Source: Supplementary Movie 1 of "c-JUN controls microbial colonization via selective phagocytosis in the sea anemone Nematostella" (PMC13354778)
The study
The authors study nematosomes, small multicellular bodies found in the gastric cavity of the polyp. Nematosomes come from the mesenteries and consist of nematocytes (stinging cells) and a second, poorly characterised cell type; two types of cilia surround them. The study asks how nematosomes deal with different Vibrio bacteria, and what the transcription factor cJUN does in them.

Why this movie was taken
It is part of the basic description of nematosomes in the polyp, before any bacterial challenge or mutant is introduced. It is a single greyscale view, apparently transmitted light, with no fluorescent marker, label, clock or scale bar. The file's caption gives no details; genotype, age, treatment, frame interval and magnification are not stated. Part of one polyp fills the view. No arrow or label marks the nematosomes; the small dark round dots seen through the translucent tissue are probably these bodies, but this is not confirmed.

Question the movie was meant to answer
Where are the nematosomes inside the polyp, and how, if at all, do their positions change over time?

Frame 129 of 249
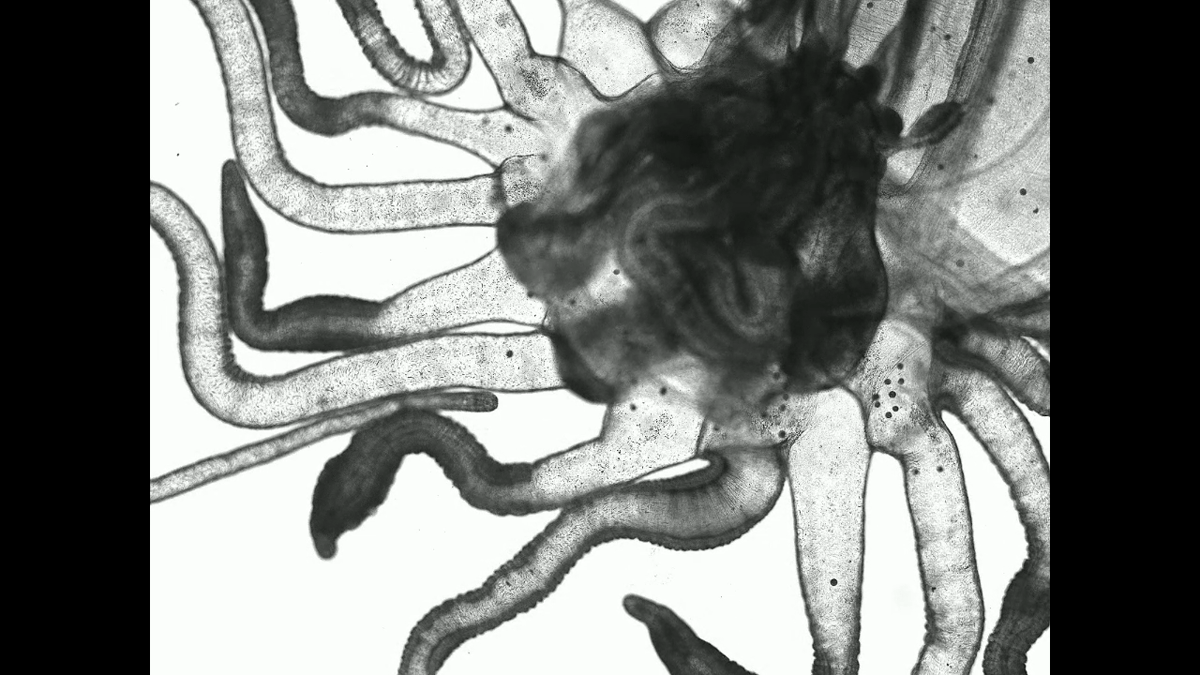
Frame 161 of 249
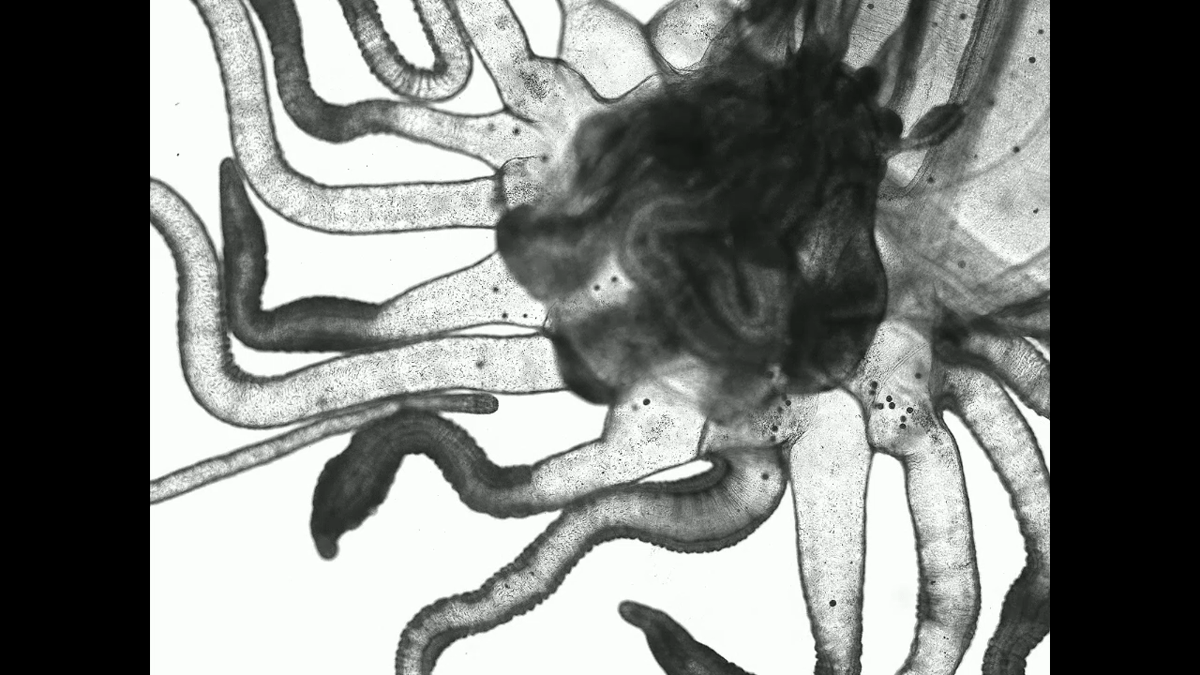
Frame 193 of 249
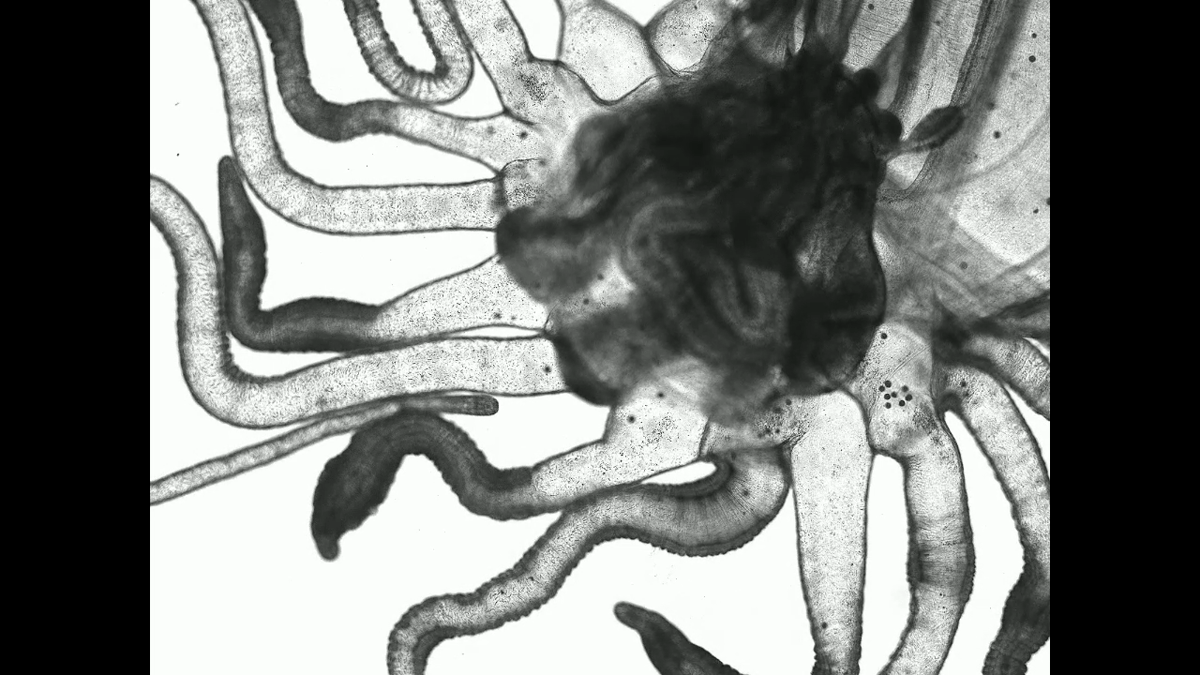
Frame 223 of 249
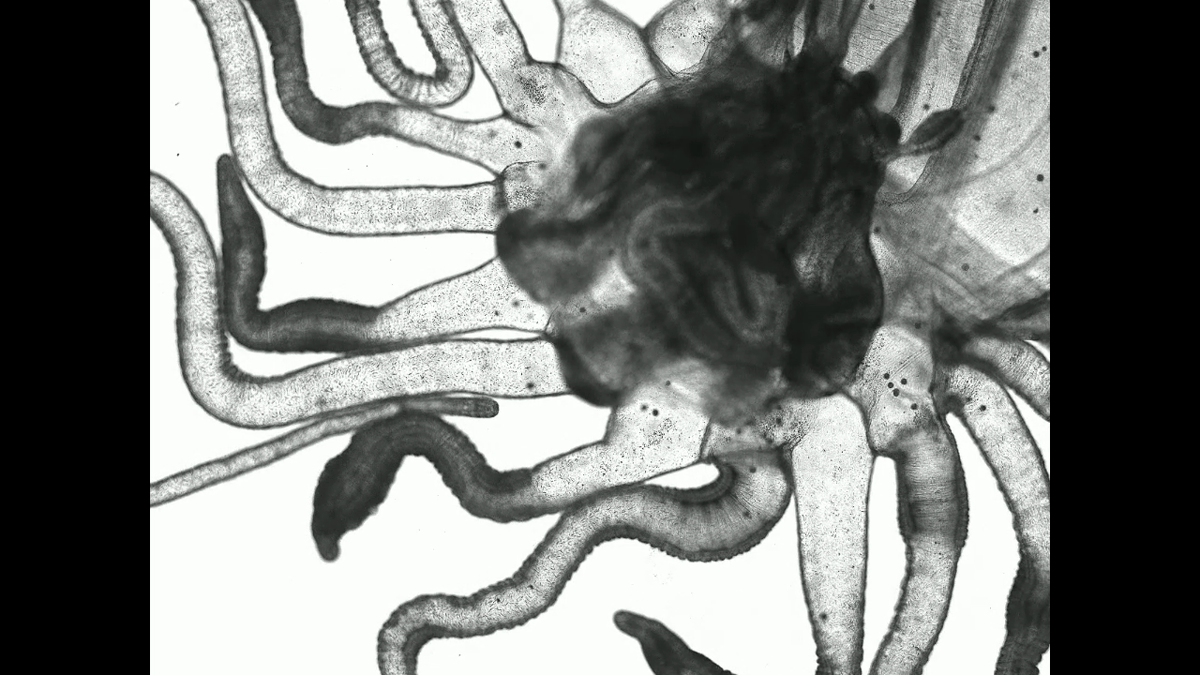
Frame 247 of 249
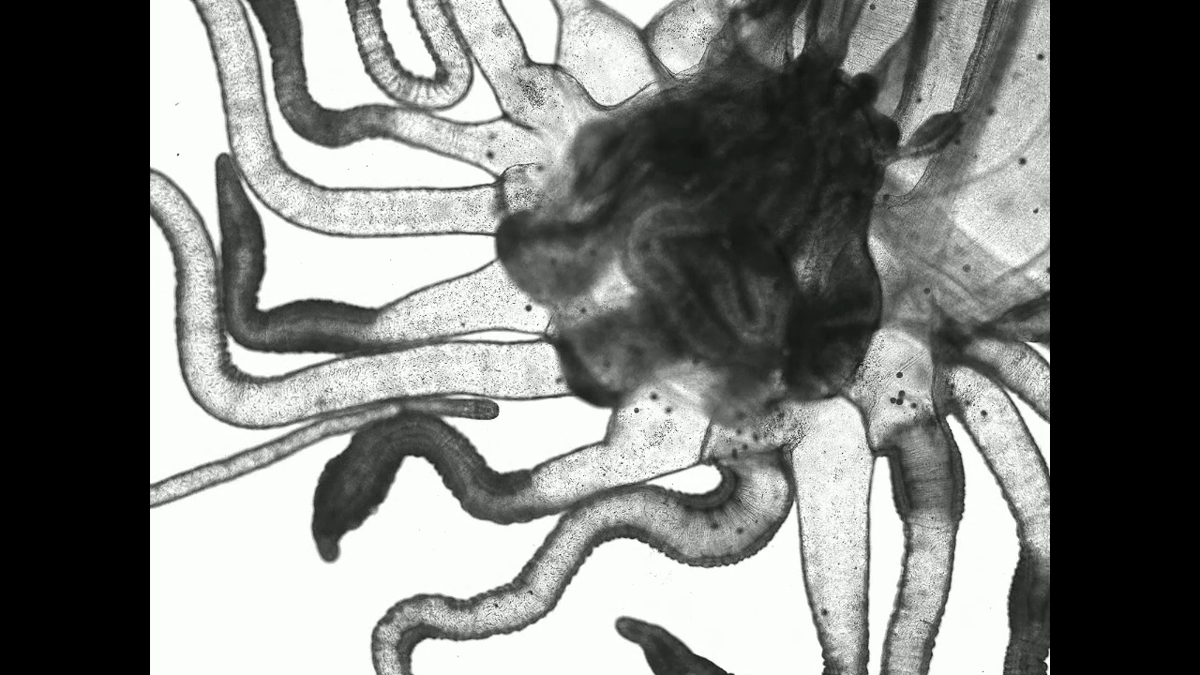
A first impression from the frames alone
Both nematosomes leave this tentacle before its contraction is conspicuous, and none is seen to re-enter. Seen: two nematosomes lie beyond the base of this tentacle. The central one reaches its furthest point at about frames 106-113, and the one near the side wall at about frame 120. By about frames 127-141 both travel inward and rejoin the base. Faint wall puckering shows around frames 127-129, but the thick dark band is clear only from about frames 161-169. I see no body go back beyond the base afterwards. Inference: a blind-ended lumen has net outflow only if it loses volume, so shared inward motion could be an early sign of slow shortening, with nematosomes acting as natural flow tracers. Opposed ciliary lanes seen at other depths could still explain two inward bodies by chance. The notes treat these as recirculation reversals and do not make this timing point.

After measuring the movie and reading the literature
Nematosomes leave a tentacle before it visibly contracts
Two drifting stinging-cell bodies leave a sea anemone tentacle shortly before a contraction band becomes obvious, but similar inward trips, including a pair travelling together, occur in neighbouring tentacles that show no such band, so ordinary two-way circulation is the likelier cause.

Do two nematosomes leaving a tentacle reveal the first, hidden stage of its contraction? This rests on two bodies, one tentacle and one contraction. The decisive tests (beads, muscle calcium, the whole tentacle, repeats) cannot be run here.

The description holds. Body A reaches its furthest point at frame 111 and is back at the base by about 135. Body B turns at about 117 and rejoins the group by about 150. None is seen to go back out, although the dark shaft could hide a late entry. The band is clear from about frame 161 and moves toward the base.

The explanation is not supported. The visible distal wall starts creeping toward the base at about frames 41-55 and accelerates at about 117-135. A therefore travelled 46 pixels outward while the wall was already shortening. B had turned inward once before, at frame 33, with the distal mark still, and moved in while A moved out past it.

The first reader named two-body inward runs in quiet tentacles as a refuter. I found one: in a left tentacle whose walls move 3 pixels or less along its axis, two bodies go out together and come back together at about frames 197-237, while a third moves outward. In all, at least six inward returns occur in the two bandless left tentacles examined, one at up to 2.7 pixels per frame. One pair shows that such runs happen, not that they are frequent.

Size points the same way. The visible shaft loses volume at a rate equal to a mean flow of 0.3 pixel per frame at the turns and 0.5 at frames 131-141, while the bodies peaked at 3.0-3.3.

Some measurements go against me. Both turns lie close to the wall's acceleration. At the moment of turning, A's speed is only about twice the flow estimate. A and B peak slightly faster than any bandless trip measured. The hidden tip could add flow. Blurring on return, which suggests a return at another depth, is clear for A, C and D but not for most of B's return. Bodies also enter a curved lower tentacle late in the movie, but its shortening is uncertain. The absence of re-entry is weak, since only two bodies entered in the first 140 frames.

Seen: two-way movement and an early wall creep. Inferred: that cilia drive it. The source paper reports free movement only. Nematosomes in adult tentacles were filmed before (PMC4877951), and two-way flow in tentacles was measured in black corals (PMC13319206). What is new is one timed example with an ordinary likely cause.

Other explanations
(a) Outflow from early shortening carries the bodies out, about 12%. For: slow shortening is real from about frames 41-55 and speeds up near both turns; peak return speeds of A and B (3.3, 3.0) are slightly above the bandless maximum of 2.7. Against: A went about 46 px outward while the wall was already shortening; flow estimate too small at the peaks; earlier B reversal with a still wall; two-body return without a band. Also at least 3 bodies enter the curved lower tentacle in frames 157-247 while two of its wall marks approach each other (about 50 to 32 px); this suggests entry during slow shortening, but those marks may slide along the edge and no volume was measured, so I give it little weight.
(b) Active swimming or a shared cue, about 5%. Nematosomes have motile cilia; nothing here separates this from flow.
(c) Artefact (drift, duplicate frames, hidden bodies), about 3%. Against: drift is at most 3 px and both bodies are followed into the base.
Lack of re-entry is weak: two bodies entered in the first 140 frames, so about 1.5 are expected in the last 106 and none has a chance near 0.2 (inference from two entries).

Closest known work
Nearest: PMC4877951 (opened): nematosomes circulate through the cavity, and its Additional file 2B shows small material and nematosomes moving through the tentacle of an adult polyp (caption read, video not viewed). Left as new: only the measured reversals and their timing against one contraction.
PMC13319206 (opened): bidirectional flow in black coral tentacles and cavities, with tracers at 0-300 µm/s, attributed to cilia. Different animal, no contraction timing in the passages read.
PMC4088927 (opened): longitudinal and ring muscles in Nematostella tentacles; no lumen flow.
PMC7467937 (opened): no match for flow, lumen, fluid or contraction.
PMC5322752 and PMC13089338 (abstracts only): hydraulic pressure moves acontia or fluid in anemones; not tentacle outflow seen with nematosomes.

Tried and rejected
Laplacian detection picked up wall edges and was replaced by local-background subtraction and eye checks. The whole-pixel wall tracker in a check showed no motion until frame 129 through rounding; the kymograph and sub-pixel tracks show motion from about frame 50. Volume assumes a round section from the outer outline; values before about frame 50 are unreliable. Wall marks at 490 and 510 are disturbed when A passes; marks at x=470 and 490 in the upper left tentacle failed late (match 0.41, 0.63) and were dropped. Contrast values for E and the first points of C and D are invalid because the body was not at the coordinate. The curved lower tentacle was tried as a second contraction: bodies enter it, but its shortening is not secure. Compensating flow into other tentacles was not tested.

